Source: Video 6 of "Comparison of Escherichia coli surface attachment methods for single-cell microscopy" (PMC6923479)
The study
The authors immobilise Escherichia coli for microscopy with several adhesives (poly-L-lysine applied in three ways, PEI, Cell-Tak, APTES) or on an agarose gel pad, and measure growth rate, cell size, division and internal pH.

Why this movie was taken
It is one of a set of seven time lapses, one per attachment method. Cell-Tak is a commercial mussel-derived adhesive. Single-panel phase contrast, 100x objective; cells appear dark on a lighter background. The strain is K-12 MG1655 with a "sticky" flagella mutation and a pHluorin plasmid (fluorescence not shown). Cells are in a flow chamber at 23 °C with fresh medium continuously supplied (probably MM9; not stated for the movie). Images every 5 min, total 12 h (145 frames). No scale given for the movie.

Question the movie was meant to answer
How do E. coli cells behave over 12 h on this surface, in attachment, growth and division?

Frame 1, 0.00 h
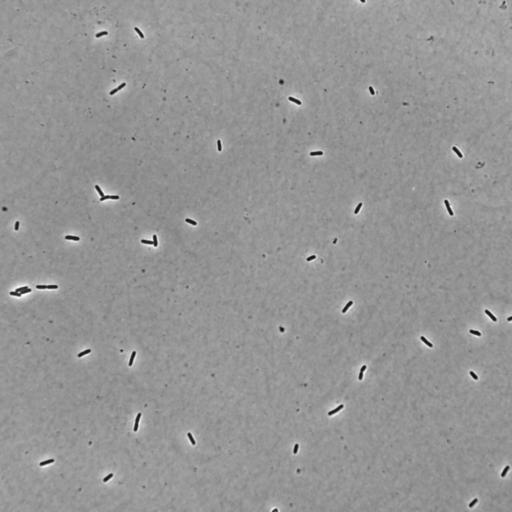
The system is a sparse population of *Escherichia coli* MG1655, rod-shaped bacteria that almost certainly lie between glass and an agarose gel pad, the last of the study's seven preparations, rather than on Cell-Tak. Each rod grows by inserting peptidoglycan along its side wall, keeping its width nearly constant as it lengthens. Once the chromosomes have segregated, an FtsZ-organised division machinery builds a septum at mid-cell and makes two daughters. A gel holds cells by pressing them against the glass and through friction; cell-surface adhesion, including the "sticky" flagella, may add to this. Nutrients would reach the cells by diffusing through the agarose, and growth at 23 °C should be much slower than at 37 °C. The experiment asks whether cells held this way can elongate and divide freely, and whether their newborn daughters stay in place.

At the start, about forty cells lie flat, pointing in many directions, as expected for rods pressed between two surfaces. Their uniformly dark, dense cytoplasm in phase contrast suggests intact cells, though it does not prove they are growing. The population looks unsynchronised: short, probably newborn rods sit among longer ones, and several end-to-end pairs show a mid-cell notch, late in division or just divided. Most cells are well separated, leaving bare surface for microcolonies; the few clusters may be siblings or cells that settled together.

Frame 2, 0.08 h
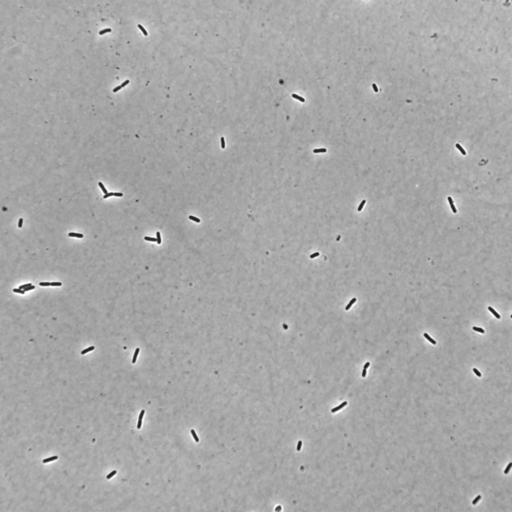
The cells stay firmly in place over these five minutes, with no clear growth, division or loss. The whole population moves by the same small step, which is stage drift rather than cells sliding. Relative to their neighbours the rods keep their positions and angles, and even the touching cells in the T-shaped and Y-shaped groups do not pivot. That fits rods held along their whole length, as a gel pad pressing them against the glass would do, since a rod tethered by one pole would probably swing.

The lack of visible elongation does not mean growth has stalled. If these cells double in roughly two to three hours at 23 °C, a guess for minimal medium, each would lengthen by only about 2–3%, too little to see here. The notched end-to-end pairs also remain aligned; septum closure and separation of the daughter walls could continue beneath this unchanged outline.

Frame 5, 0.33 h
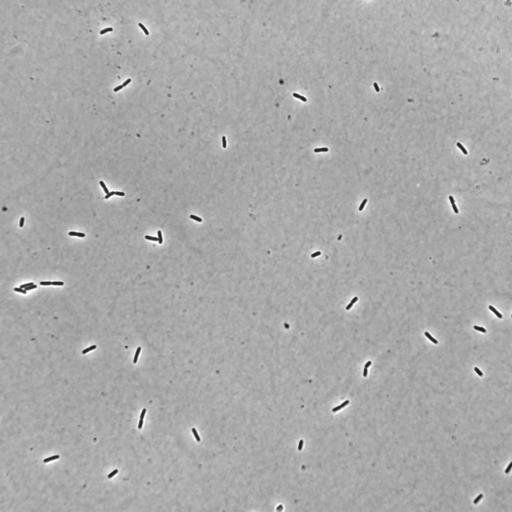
The rods are elongating under the gel, as wall synthesis along their sides adds length with little change in width. Nearly every single rod has gained about 3–8% over 15 minutes, including the aligned pair beside the cluster and the single rod lying above it. The gain fits the guessed two-to-three-hour doubling time and suggests that confinement has not stopped growth.

Division is also probably advancing in the longest rods. The mid-cell notch looks somewhat clearer in the pair near the two uppermost cells and in the rod at the centre of the right-hand group, as expected if the septum is pulling the envelope inward. No daughters have clearly moved apart in these rods, and phase contrast cannot show whether their cytoplasms are already sealed off. In the Y-shaped group the short inner cell begins to bend away from its partner. No cell has been lost or has swung free as the rods begin to lengthen.

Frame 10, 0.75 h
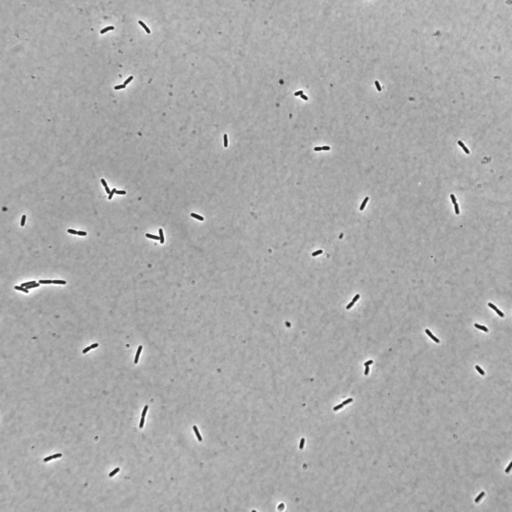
Several rods are now completing division, and newborn daughters are breaking alignment without leaving their place. In the rod in the upper middle, two daughters swing into a sharp angle within the last five minutes, so the final link probably yielded suddenly. The distance between their outer poles shortens by about a tenth as they turn. In other *E. coli* work, amidases split the shared septal wall; here, elongation against friction with gel and glass may have loaded the link before it gave way. Between glass and agarose, stronger adhesion at the old poles is reported to make sister cells grow toward each other and buckle [PMC5856753].

Other pairs bend more gradually: the pair below the two uppermost cells opens at its junction, and the short cell in the Y-shaped group rotates away from its neighbour. Thus being held along the side does not fully prevent pivoting, as the early notes implied.

New mid-cell constrictions in several long rods show septation advancing at different times, confirming an unsynchronised population. The aligned pair beside the cluster has lengthened by about 15% in 25 minutes, compatible with doubling in a little over two hours. No cell visibly leaves.

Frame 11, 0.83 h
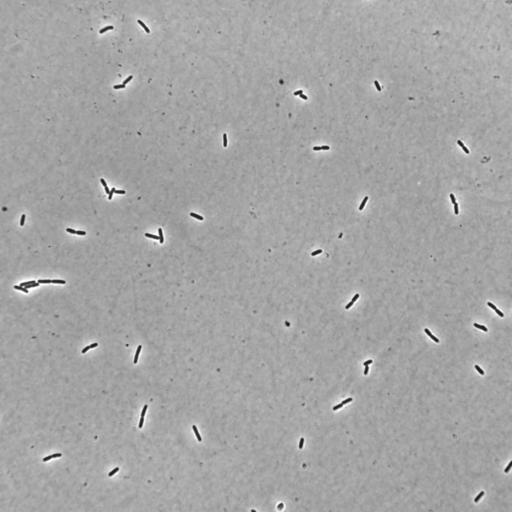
The population has paused only in appearance. No further daughters snap apart and no cell is lost in these five minutes, and any elongation is too small to separate from measurement error, as expected at the growth rate estimated earlier.

The useful evidence is what the newly bent pairs do next. The daughters in the upper middle keep the sharp angle they had just reached and swing no further. Their pivot was therefore a brief movement followed by rest, which fits a one-time mechanical release at the weakening septum. Friction with gel and glass probably holds the new angle, though a remaining wall link between the daughters could also help.

The notched rods, including the pair above the cluster and the bent rod below it, stay joined. Septal wall synthesis and splitting probably continue there, but this interval shows no clear deepening of the constrictions.

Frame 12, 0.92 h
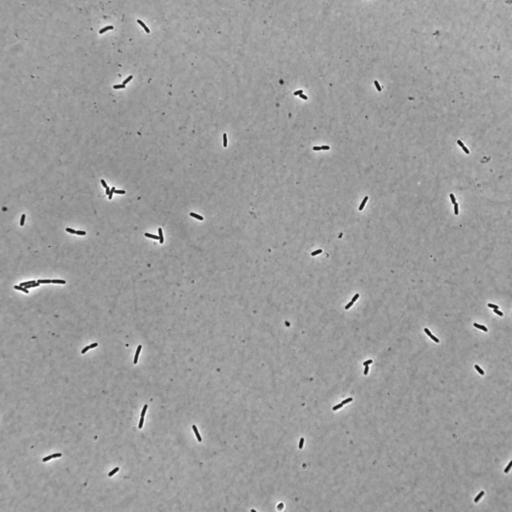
Another cell has completed division: the notched rod at the right, just above a shorter neighbour, snaps into two daughters within five minutes. The daughters do not simply open like a hinge. Both turn in the same sense, the upper one more, and their new inner poles slip past each other until they partly overlap. Until the break the rod was still lengthening freely, its outer poles moving apart; as it breaks, the distance between them falls by about 12%. Friction under the gel could have loaded the joint so that it buckled sideways, but the inward movement of the outer poles suggests that something also draws the sisters side by side, perhaps a remaining envelope link or adhesion between them. On agar, such sliding of daughters is known and depends on how strongly cells interact with the gel [PMC2818839]. The overlap suggests that little shared wall remains.

The long rod at the upper end of the Y-shaped group also breaks at its notch, its inner daughter turning across the neighbouring cells. Other constricted pairs remain joined, and all new daughters stay in place.

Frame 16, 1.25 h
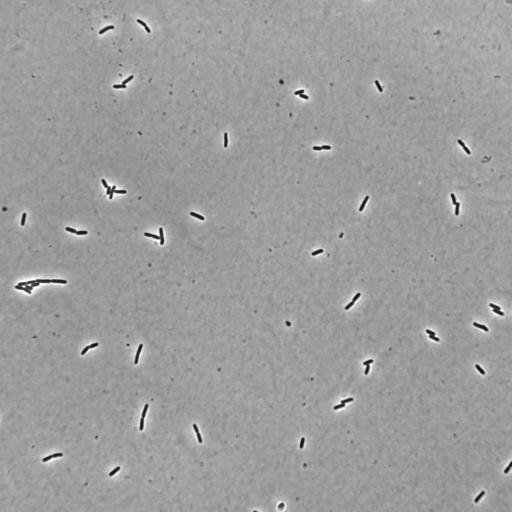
Cells keep finishing division by the same sideways slip. The long rod below and beside the right-hand group first bows at its notch, then by 1.17 h becomes two staggered daughters within five minutes. Both turn in the same sense and their inner poles slide past each other, while the distance between the outer poles, which had been growing, shortens by nearly a fifth. The bend before the snap fits a joint loaded in compression as the septal wall weakens, and the shortening shows that the outer ends are not held rigidly. The offset end-to-end pair near the bottom slips in the same five minutes but more mildly, probably because its septal link had already been mostly cut.

The pair that snapped at 0.92 h settles a little closer to parallel, then holds, so that pivot was not quite finished in one step. In the crowded cluster, at least one lower rod also seems to resolve into staggered daughters. Notches deepen in other elongating rods, including the isolated lower-middle one. No cell is visibly lost, so daughters remain beside their siblings and begin microcolonies.

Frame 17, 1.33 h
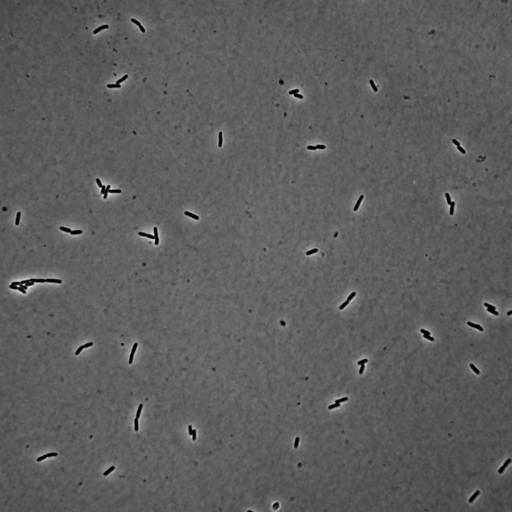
The isolated lower-middle rod, whose notch was deepening at 1.25 h, finishes division in these five minutes. It becomes two staggered daughters lying nearly side by side, each turned the same way, with overlapping inner poles and an end-to-end distance about one fifth shorter. Because this cell has no neighbours to push it, crowding is not needed for the slip. Compression of the joint against friction under the gel could start it; attraction between the sisters, or a remaining link, would explain why the outer poles then come closer.

The end-to-end pair near the upper right edge also slips slightly out of line at its junction, so its septal link is probably yielding more gradually. The side rod of the T-shaped group seems more clearly notched, but the overall dimming makes constriction depth hard to compare. The daughters that snapped by 1.17 h keep their stagger, again a quick release followed by rest. No cell is lost, and the cell newly seen at the right edge came into view through stage drift.

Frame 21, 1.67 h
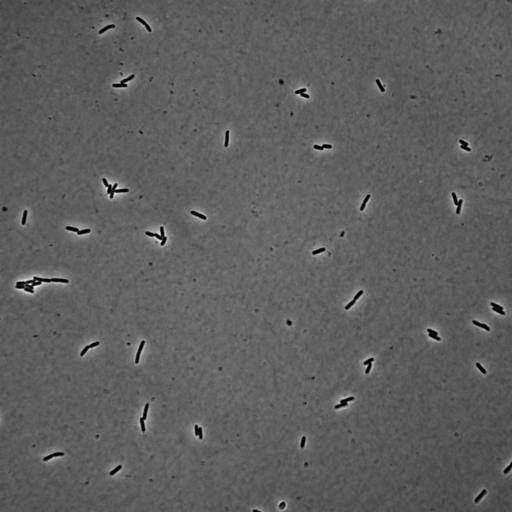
The population keeps dividing by brief releases between stretches of steady elongation. The end-to-end pair near the upper right edge, already slipping at 1.33 h, snaps into staggered daughters within five minutes and then holds. Its end-to-end distance shortens by about a fifth, as in earlier breaks.

In the T-shaped group, two cells yield together in the last five minutes. The crossbar rod breaks at its notch and its lower daughter swings to a sharp angle, while the side rod, whose constriction had become clear beforehand, kinks at mid-cell. Their touching ends may couple them, so one release could have pushed a weakened septum past its limit, though coincidence is possible. In the crowded cluster, the chain's inner rod slips out of line with its neighbour over one interval.

Isolated rods lengthen by roughly 6–11% in 20 minutes, most by about 9–10%, so typical doubling is near two and a half hours and the slowest rods take about four. No cell visibly leaves; those missing at the right edge left by stage drift.

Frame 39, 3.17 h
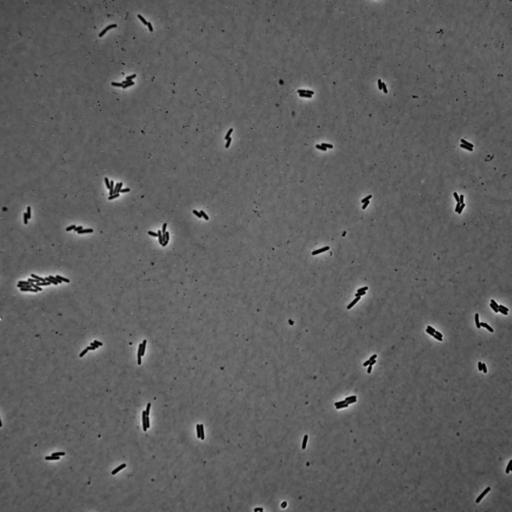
Most lineages now pass through another division, and their daughters stay beside one another as two- to four-cell microcolonies. No cell visibly leaves. In the crowded cluster, the outer rods buckle one after another between about 1.9 and 2.4 h, yet its total length hardly changes. Growth is therefore taken up by sideways slip and overlap, as expected if sliding the whole chain outward under the gel costs more than folding it. Below it, the bent pair kinks sharply by 2.42 h, and one sister divides by 2.67 h while the other stays whole, so even siblings keep different division times.

The angle reached at 0.75 h was not final: the upper-middle daughters keep an open angle to 2.17 h, close to nearly parallel within the next five minutes, then lengthen side by side. Such packing can thus also be a sudden step. Growth probably builds up stress until a contact with gel or glass slips, and adhesion between sisters may help pull them together.

Some undivided rods, such as a short one in the lower middle, gain only about 20–30% in 1.5 h, implying doubling nearer four or five hours; the earlier two-to-three-hour estimate is too fast for them, though several rods still keep it.

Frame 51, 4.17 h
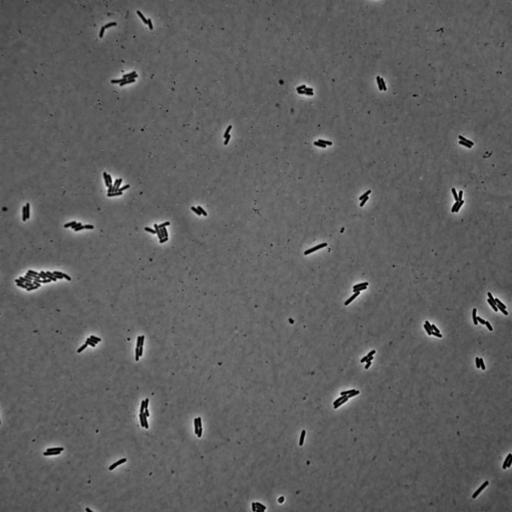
The lineages are folding growth and division into compact microcolonies, combining quick septal breaks with further turning. The long curved rod at the upper left kinks at mid-cell around 3.5 h. In the upper middle, both sisters have broken into angled daughters by 4.17 h, so some siblings stay nearly in step. The lower-left stack bows outward, then becomes staggered by 4.17 h, repeating the bend-before-break sequence.

In the crowded cluster, a gap opens among the cells by 3.67 h and later narrows, while its length changes little; dividing rods probably push neighbours apart, then rearrange to fill the space. The T-group's upright rod tilts gradually across its neighbours, probably driven by their growth. Staggered sisters at the far left and upper right close toward parallel, so packing side by side continues.

The isolated central rod gains about a quarter to a third in an hour without dividing, implying doubling in roughly two and a half to three hours, whereas the short lower-middle rod gains less than 10% and one near the lower right edge about 10–15%. Growth therefore varies between cells, and the four-to-five-hour estimate is not population-wide. No cell visibly leaves.

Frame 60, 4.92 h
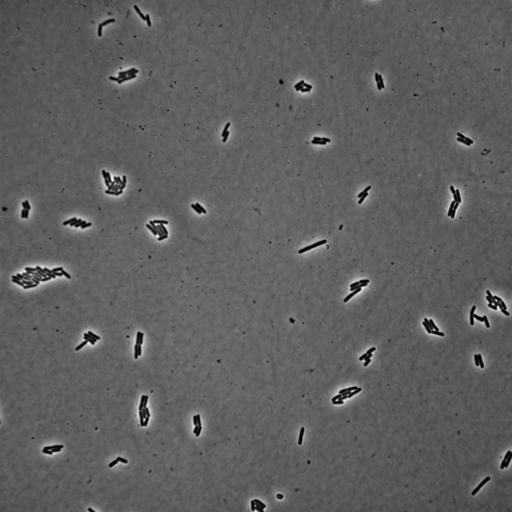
The lineages go through another round of septal breaks, and their colonies fold inward as they grow. The far-left sisters, still straight and parallel at 4.83 h, both kink at mid-cell by 4.92 h. They are probably near the same cell-cycle age, but since they touch, one break may also have triggered the other. The isolated lower-left rod, nearly straight at 4.17 h, bows by 4.42 h and is bent into angled daughters between 4.50 and 4.67 h, again bending before breaking.

Turning follows. The zigzag chain settles into a neat stagger, the T-group's outlying rod swings parallel to its neighbours, and the open V at the right closes abruptly between 4.67 and 4.75 h. Side-by-side packing probably comes from growth pushing rods until friction or adhesion yields, perhaps with cell-to-cell adhesion.

The central rod gains nearly another quarter in 45 minutes yet stays undivided, now about twice the length of many neighbours, so its division lags its healthy elongation. No cell visibly leaves.

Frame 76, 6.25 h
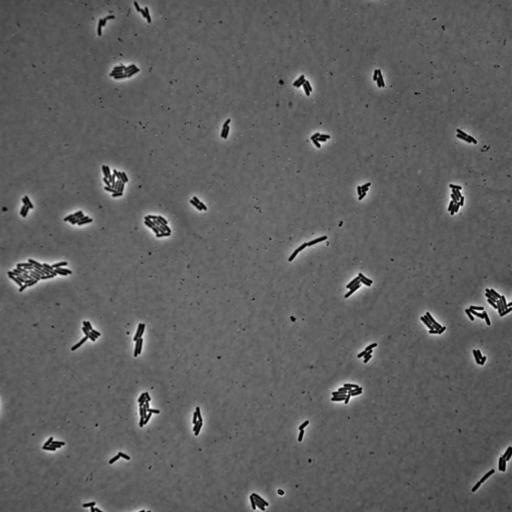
Growth is now pushing cells outward as well as folding colonies inward. The central rod begins to yield after its long delay: it shows a mid-cell notch and a curve by about 5.5 h and bows clearly by 5.83 h, having lengthened by about a quarter since 4.92 h; by 6.25 h it is over 40% longer and still joined. One outer pole stays put while the other is driven outward, so the two ends are held unequally, as expected if one pole adheres more strongly. The lower-middle rod that had grown slowly also bows before its septal link gives way, kinking sharply between 6.00 and 6.25 h.

Packing also reverses in places. The compact upper-middle group opens from 5.5 h and splits into two diverging pairs by about 6.1 h, and cells splay from several other colonies, probably because dividing neighbours lever them around uneven contacts. Elsewhere, the T-group fills its internal gap by 6.25 h.

The lower-left V-shaped sisters barely lengthen, so growth remains uneven. No cell visibly leaves.

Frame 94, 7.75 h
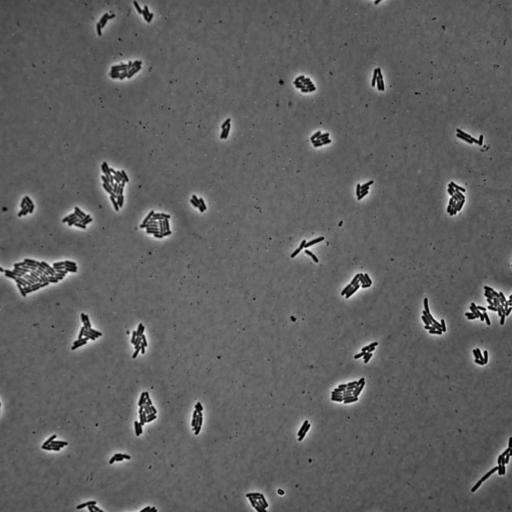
The lineages are dividing in near-synchronous family groups, then packing into flat rafts. The chain of paired rods beside the triangular colony stays nearly in line until 7.08 h, but by 7.25 h it has buckled sideways into a short zigzag. Similar cell-cycle ages probably set the timing, with mechanical coupling perhaps spreading the breaks.

The central rod's long-delayed division ends with a daughter swinging outward between 6.42 and 6.58 h. It then stays put beside its kin, so gel and glass still hold it.

Reorganisation is fast in compact colonies. The upper-middle group, splayed at 6.33 h, closes into a raft by 6.42 h, and the T-group opens a gap, then stacks into parallel rods by 6.75 h. The large cluster now also extends at its ends, so sideways slip no longer absorbs all its growth.

The V-shaped sisters, which I noted were barely lengthening, both appear to have divided by 7.25 h, so they were slow, not arrested. No cell visibly leaves.

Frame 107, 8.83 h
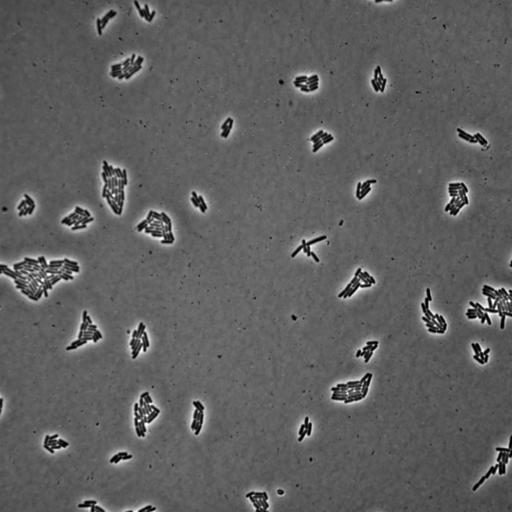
Growth in the biggest colonies is now turning rods within the raft as well as lengthening it, and it has joined two founder families. In the right-hand group, the upper colony's spreading rods reach the family below it by about 8.25 h and bridge the remaining gap by 8.5 h; both kept their places, so dividing cells closed the distance.

In the large cluster the right end barely advances while the lower side bulges. A rod turns steeply outward at the lower edge by 8.33 h, another stands upright at the upper edge by 8.83 h, and the interior splits along bright seams. Dividing cells are probably compressed until some rotate across their neighbours, which relieves pressure sideways; no second cell layer is evident.

Smaller colonies repeat the division cycle. The lower-middle sisters stay straight until 8.50 h, then both kink by 8.67 h and form a staggered foursome by 8.83 h. The upper-right V closes by about 8.1 h, then buckles by 8.83 h. The central rod's outlying daughter divides, with its progeny bridging back to their kin, so its separation was temporary.

Meanwhile the spindle-shaped colony above the large cluster closes its gaps by 8.50 h. No cell visibly leaves.

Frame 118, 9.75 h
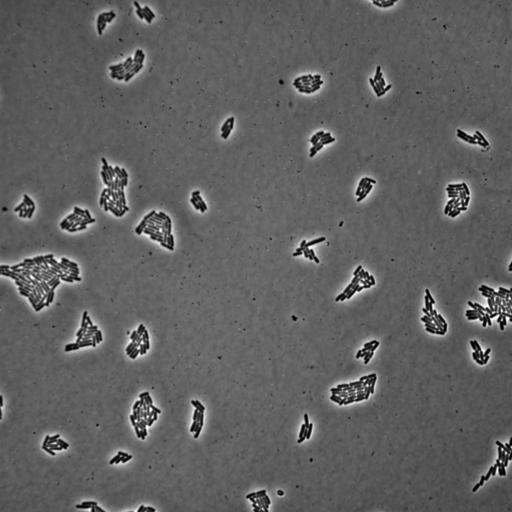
The biggest colonies are realigning as they grow, so the steep rods of 8.83 h were passing states. In the large cluster, the upright rod at the upper edge and the outward-turned one below are taken into the raft by about 9.33 h. The interior regroups into aligned blocks and the lower side grows into a wedge, while the right end barely advances. Dividing rods probably push neighbours until they slide into line, with outward growth going where friction and neighbours resist least.

Septal breaks still set off fast folding. The triangular colony's protruding arm stays straight to 9.42 h, then lies doubled side by side by 9.58 h. One long outlying rod of the central family breaks into turned daughters by about 9.58 h. The spindle-shaped colony carries a small notch on one side from about 9.1 h, which deepens into a waist by 9.75 h as its lower cells turn, probably because divisions at mid-colony unlock the two blocks.

No cell visibly leaves.

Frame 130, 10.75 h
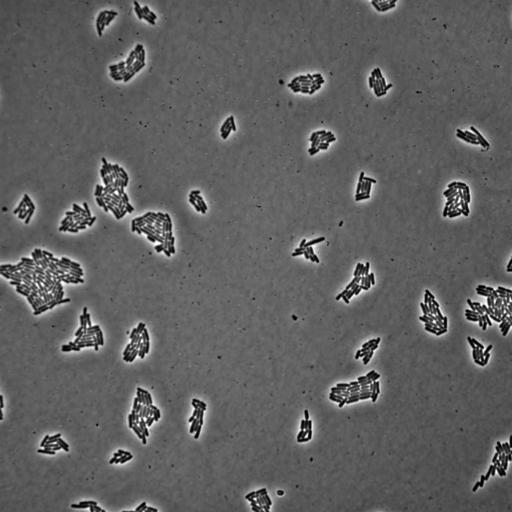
Growth keeps loading the largest rafts, which relieve it by opening gaps and then shifting their cells. In the large cluster, an internal gap widens by 10.42 h, shrinks by 10.58 h and is filled by 10.75 h. Over those last two steps a lower-edge rod swings outward and the upper edge bulges, while the right end still advances little. Dividing rods probably wedge neighbours apart, then contacts with gel and glass slip and cells refill the space.

The waisted spindle colony spreads its lower block sideways and nearly touches the colony beside it, whose lower margin split open by about 10.42 h. Another pair of founder families is thus closing its bare strip, as the right-hand families did earlier.

Small families differ in packing: the open upper-right group closes into a raft by about 10.25 h, while the lens-shaped group below it splays, with rods turned across both ends. The central family barely lengthens in this hour, after growing briskly earlier, so slow growth can follow fast growth within one lineage. No cell visibly leaves.

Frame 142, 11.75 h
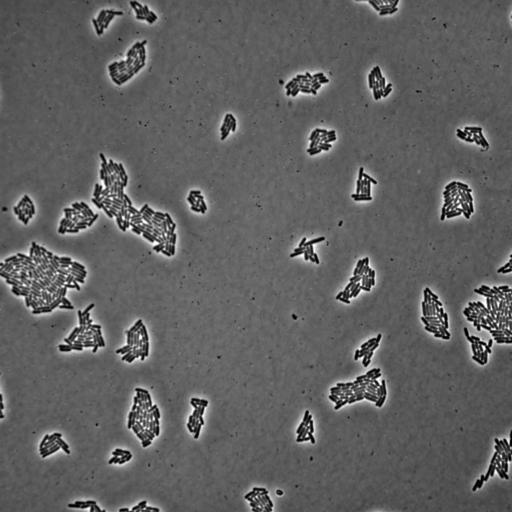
Growth has now joined two more founder lineages. The spindle colony and its neighbour still show a gap at 11.25 h but touch by 11.42 h, and rods fill the junction by 11.75 h. Both colonies kept their places, so they probably met by pushing dividing cells across the remaining surface, not by sliding bodily together.

In the large cluster, the outward-swung lower-edge rod breaks into an angled pair by 10.92 h. The triangular gap this leaves closes mostly between 11.17 and 11.33 h: a quick septal release followed by packing some twenty minutes later. Inside the raft, one rod looks short and unusually dark from about 10.92 h, then lengthens and fades by 11.75 h; it may have tilted on end under compression, but no second layer follows. The recess beneath the right end also fills, rounding the raft, probably because concave margins are where sideways-pushed cells can go.

Smaller families still fold abruptly. The long outer rod in the far-right family yields by 11.00 h, and rods splay from the lower end of the compact colony beside the triangular one by 11.33 h. The central family gains only about 15% in the hour, so its slow growth persists. No cell visibly leaves.

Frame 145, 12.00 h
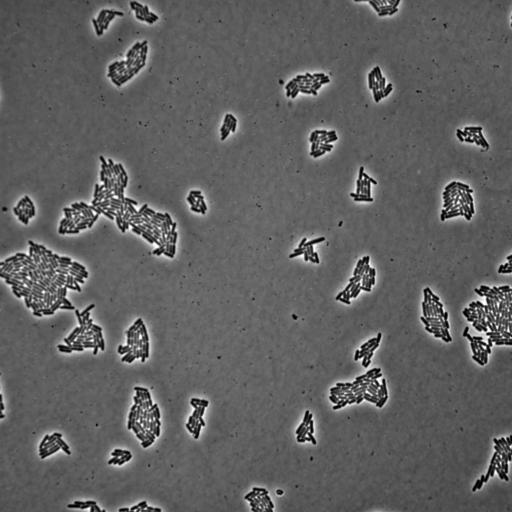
Growth brings more neighbouring lineages into contact. The colony to the left of the joined spindle pair still shows a narrow gap at 11.92 h, but by 12.00 h rods bridge it. The small group below the large right-hand colony reaches that colony at the same time, and an arm of the triangular colony comes close to the large cluster's lower edge. In the last five minutes a rod at the spindle pair's own junction also swings outward, probably squeezed out by growth where the two rafts press together.

Septal breaks continue at colony edges, where cells are freest to turn. The leftmost rod splayed from the compact colony beside the triangular one folds into angled daughters by 11.92 h, a lower-edge rod of the large cluster kinks by 12.00 h, and the small group against the large right-hand colony gains an angled pair at its tip by 11.92 h.

No cell visibly leaves. Over 12 h, then, the pad lets cells elongate, divide and keep nearly all daughters, but retention crowds them. Families still differ greatly in size, consistent with the uneven growth seen throughout.

